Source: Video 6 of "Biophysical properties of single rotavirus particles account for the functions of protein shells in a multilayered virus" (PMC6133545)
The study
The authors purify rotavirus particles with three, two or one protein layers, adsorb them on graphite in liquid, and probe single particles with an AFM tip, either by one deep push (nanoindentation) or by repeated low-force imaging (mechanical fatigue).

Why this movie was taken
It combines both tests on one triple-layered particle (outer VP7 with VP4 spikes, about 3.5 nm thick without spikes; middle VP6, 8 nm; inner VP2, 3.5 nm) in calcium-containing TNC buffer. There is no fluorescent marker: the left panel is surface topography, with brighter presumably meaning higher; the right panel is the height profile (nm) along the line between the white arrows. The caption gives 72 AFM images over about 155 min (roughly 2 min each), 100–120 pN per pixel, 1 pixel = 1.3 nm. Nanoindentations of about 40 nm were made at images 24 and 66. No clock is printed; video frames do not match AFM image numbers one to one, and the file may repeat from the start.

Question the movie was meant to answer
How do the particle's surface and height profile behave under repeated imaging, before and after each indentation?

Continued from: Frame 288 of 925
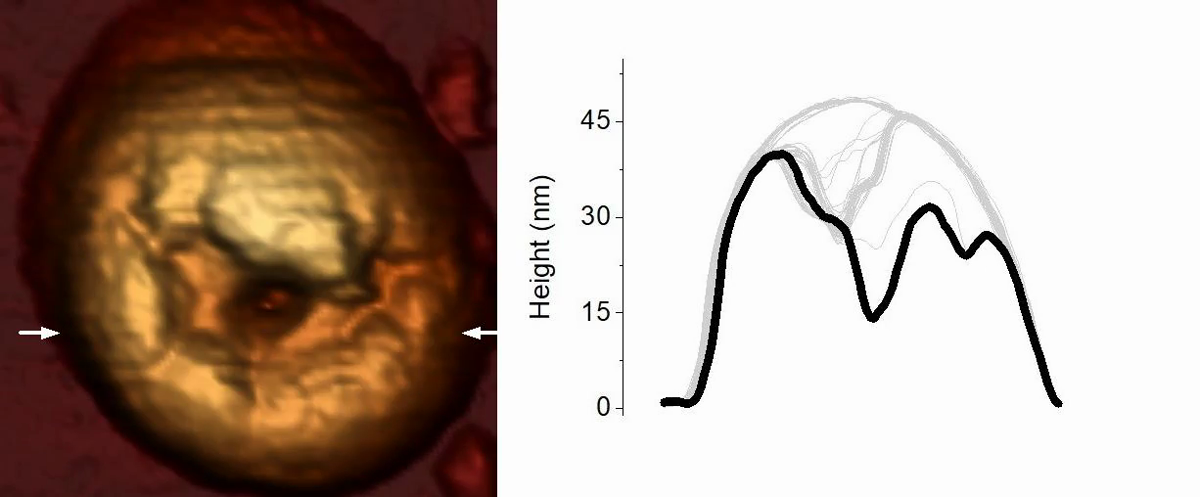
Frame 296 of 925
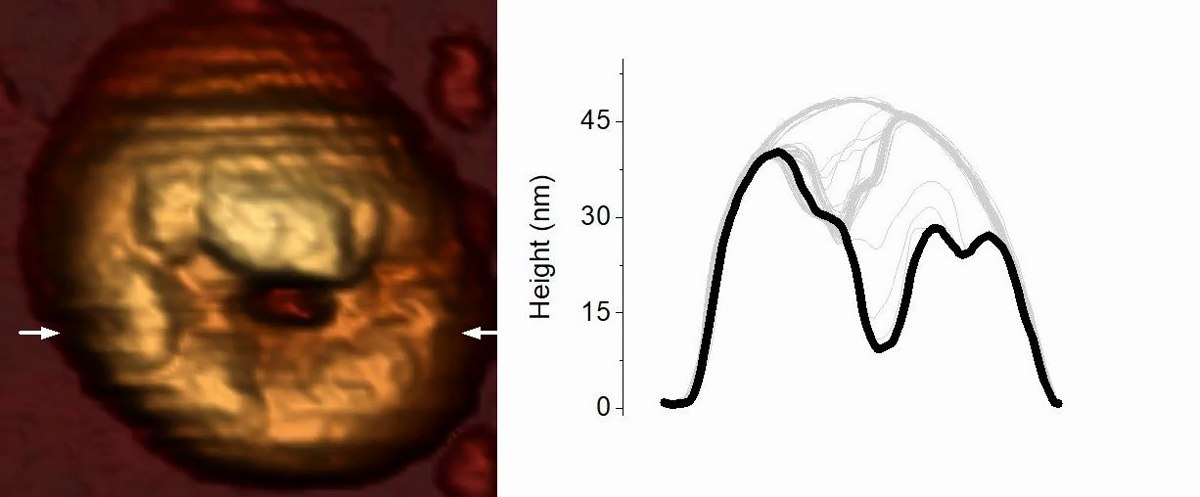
The virus is being emptied further, with each loss smaller than the last. Over about two AFM images the pit floor drops from 14 to 11 and then to 9–10 nm, and the pit widens into an oval cavity along the broken edge of the summit slab. A small spur at that edge disappears early, so fragments near the hole are probably being dislodged. The slowing descent fits gentle scans clearing loosened dsRNA, polymerase or shell debris until the tip nears something firmer. The fragment inside changes shape each time, which suggests it is mobile, but topography cannot identify it.

The floor is now lower than an intact 15 nm wall resting on graphite would allow, so my earlier idea of reaching the opposite wall needs that wall to be compressed, cracked or partly lost.

The sunken block falls about 3 nm, to 28 nm, and then holds. The 40 nm shoulder, summit slab and outer flanks persist, so the remaining shell still stands as an open cup despite its lost core support.

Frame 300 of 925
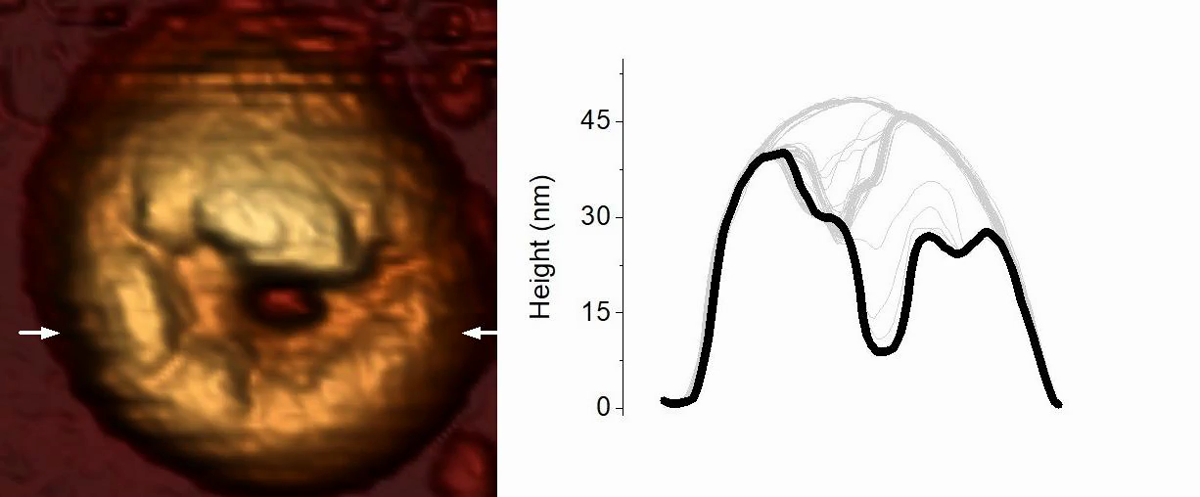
The virus's emptying has almost stopped: over about one further scan the pit floor stays at about 9 nm, after falls of 11, then 3, then 1–2 nm. The floor also now reads flat rather than narrow, which suggests the tip is resting on something firm instead of wedging between the broken walls. The likeliest candidates are the opposite wall, compressed or cracked below its 15 nm thickness, or a tightly packed residue of RNA and protein; bare graphite would read near zero.

The cavity's mouth is rounder and its inner fragment now looks like a compact patch, so loose material is probably still shifting. The sunken block's inner edge stands slightly nearer the pit, while its height changes by only about 1 nm, consistent with a loosened plate settling sideways or with altered tip contact.

The summit slab keeps its place, though its pit-side edge is more stepped. The 40 nm shoulder, 30 nm ledge and outer flanks hold, so the surviving lower shell still supports itself.

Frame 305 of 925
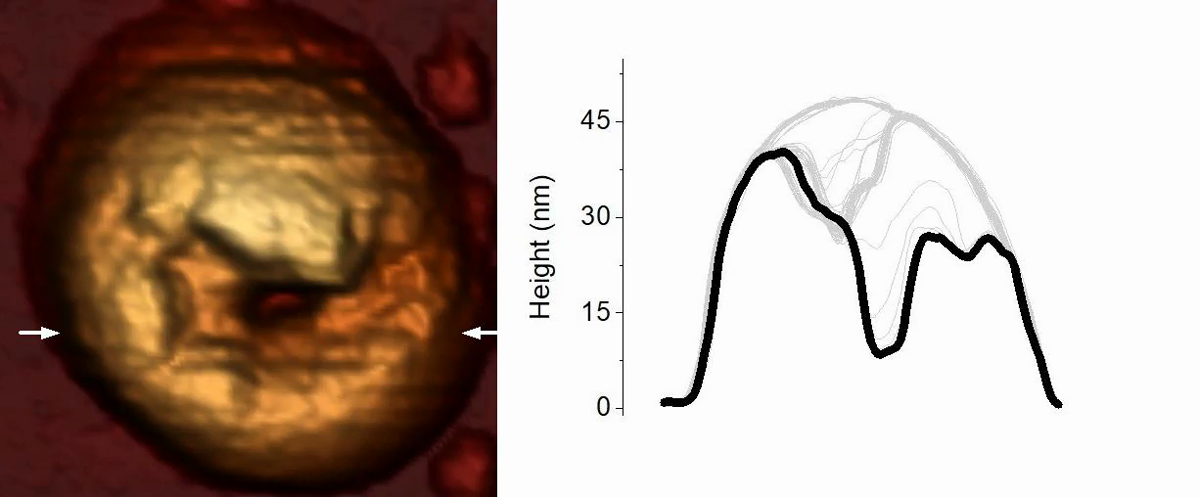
The broken shell has settled into a near-stable state, with only small adjustments along the wound's edges. Over about one further scan the pit floor stays near 9 nm, the sunken block at about 27 nm and the shoulder at 40 nm. A second scan without real deepening strengthens the idea that the tip now rests on something firm, either the flattened opposite wall or a packed residue of RNA and protein.

The cavity's mouth has changed from an oval to a slit tucked under the summit slab, and the 30 nm ledge now slopes instead of lying flat. The slab or the opposite lip may have tilted slightly toward the hole, as plates that have lost their neighbours and core support could do. However, the whole particle also looks shifted and skewed, and new grooves beside the ledge follow the scan direction, so drift or unstable tip contact could explain much of this. Closure or repair is not indicated.

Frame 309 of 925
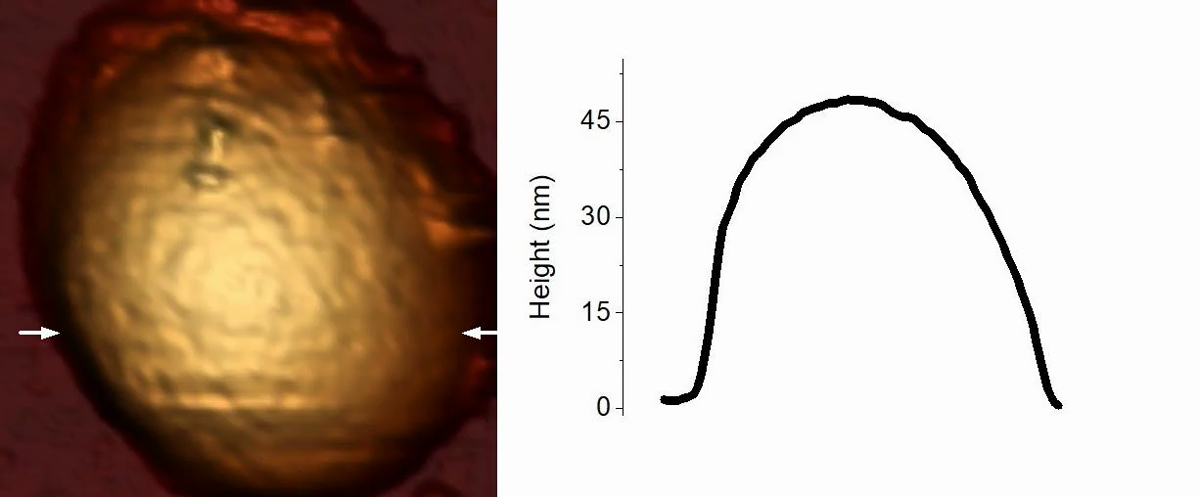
The virus has not healed: the recording has ended and the file has restarted with the same particle before either push. In one step the old height traces vanish, the 48 nm dome returns, and the opening image's pit and speck and straight ledge reappear. Shell plates and genome lost from a wound could not reassemble in place like this. The true end state is the broken cup, with its pit near 9 nm, the block near 27 nm, the shoulder at 40 nm and a summit slab still standing.

The pass holds exactly 72 distinct images, and the two collapses first appear in images 25 and 67, each the image directly after a recorded push. The pushes themselves, not slow fatigue, are therefore the likely cause of both.

The complete pass shows an outer coat that tolerated 24 gentle images with little visible loss, then, once breached, lost or sank wall in steps under similar loading. An unindented triple-layered particle in the same buffer (the study's Video 5, at a lower 60–100 pN) kept an uncratered dome, near 61 nm, through about 81 images, which supports the first push as the seed of this damage. The second push led to opening of the core within a few images.

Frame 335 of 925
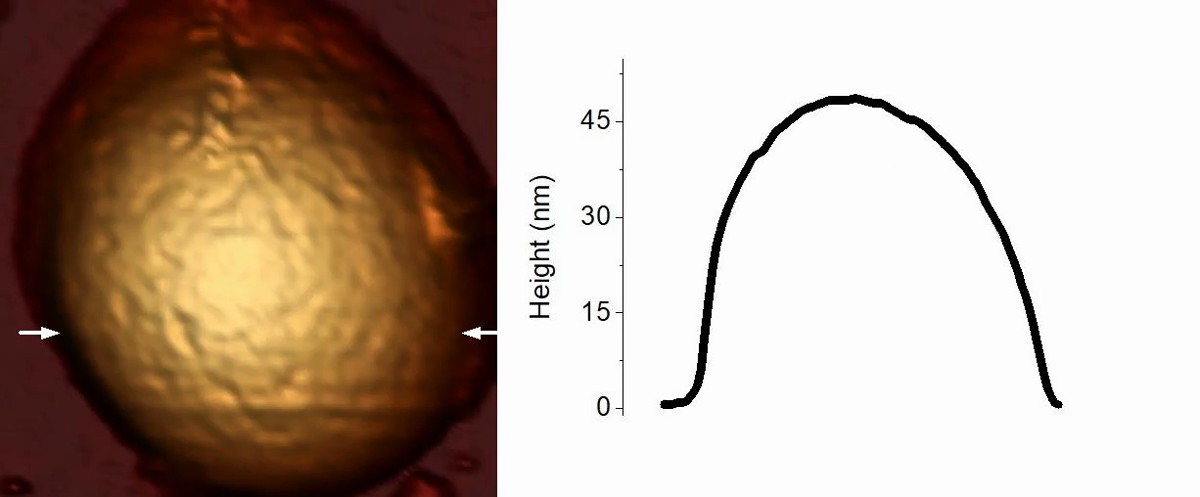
The virus again shows its coat surviving gentle scanning, but this is a replay of the opening images before either push, so it is not an independent test. Over about six scans the dome peaks near 48 nm and both flanks keep their curve. A dip of about 1 nm on one flank, clearest now near 39–40 nm, is well below the 3.5 nm of a VP7 layer, so it fits altered capsomer relief or tip contact better than lost trimers.

The second look sharpens one point. The pit and speck are distinct only in the first image; one scan later that site is a cluster of small bumps, which keeps rearranging but stays in place. Shallow grooves now branch from it toward the summit, though they appear in only this scan and cannot be called cracks. A mobile spike or slightly loosened coat protein remains the likeliest source. The raised feature on the far flank also persists, consistent with attached protein.

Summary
Rotavirus packs its dsRNA inside VP2, VP6 and VP7 shells; calcium holds VP7 trimers together over VP6. This coat must survive outside the cell yet come off during entry. Times assume the 72 images are evenly spaced over 155 min.

For about 50 min (24 images), the particle stayed a dome near 48 nm along the line. Near 52 min, in the image after the first push, its wall had failed locally, dropping to about 34 nm. By about 60 min the floor lay near 28 nm, below the depth of all three layers, so the wall was probably breached or bent inward. From then to about 140 min the floor changed little while the rim lost or sank pieces in steps: a shallow strip opened toward the summit near 86 min, and a rim block and then a neighbouring plate gave way near 103–106 min. Near 142 min, in the image after the second push, the wall between wound and far flank collapsed and a lump appeared on the graphite beside the particle. Within about 7 min a new pit beside the old floor reached 9–10 nm, then held, while a summit slab and the lower flanks stood. From frame 309 the file replays the start.

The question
The movie answers this largely. It clearly shows one particle tolerating gentle scanning (frames 1–99), breaking locally in image 25 (103), losing wall in uneven steps under further scanning (108–253), then collapsing in image 67 and opening deeply (283–300). Each collapse comes in the image directly after a recorded push. Damage thus makes the shell more vulnerable to loads it previously tolerated.

The study's other movies support this. Unindented triple-layered particles in the same buffer kept their domes without a crater, one for about 81 images at 60–100 pN (Video 5) and one for 32 images at 100–200 pN (Video 1), with early height loss and some slimming of the flanks. A double-layered particle (Video 3) wore down within 17 images at only 60–70 pN, as expected if the outer coat protects.

It does not show cleanly which layers failed: the drops rarely match 3.5, 8 or 11.5 nm uniquely, and lost wall looks like sunken wall. The pushes themselves are unseen. It is one indented particle, already low at the start, and the longest control was scanned more gently, so fatigue may still have prepared each break.

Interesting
1. The wall fails in blocks along earlier grooves (172–253), and the plate goes one image after the rim beside it (207–211). Cracks may follow weak capsomer contacts, so neighbouring trimers let go together. Moderately sure of the steps, unsure of the path. Test: faster, higher-resolution AFM compared with the icosahedral lattice, and crack simulations.

2. The floor holds at 26–31 nm for about 80 min and never gives way: after the second push the deep pit opens beside it, where the shelf had stood (283–296). The floor may be wall bent inward and braced, or packed RNA. Place and timing are clear, cause speculative. Test: repeat with genome-free particles, with nuclease, or with a fluorescent RNA dye during AFM.

3. A summit slab and the lower flanks stand although the wall between them and the core support are gone (283–305). The wall may carry load locally, or graphite adhesion may brace it. Survival is clear, cause uncertain. Test: vary substrate adhesion, and compare calcium-depleted and double-layered particles for how far cracks spread.

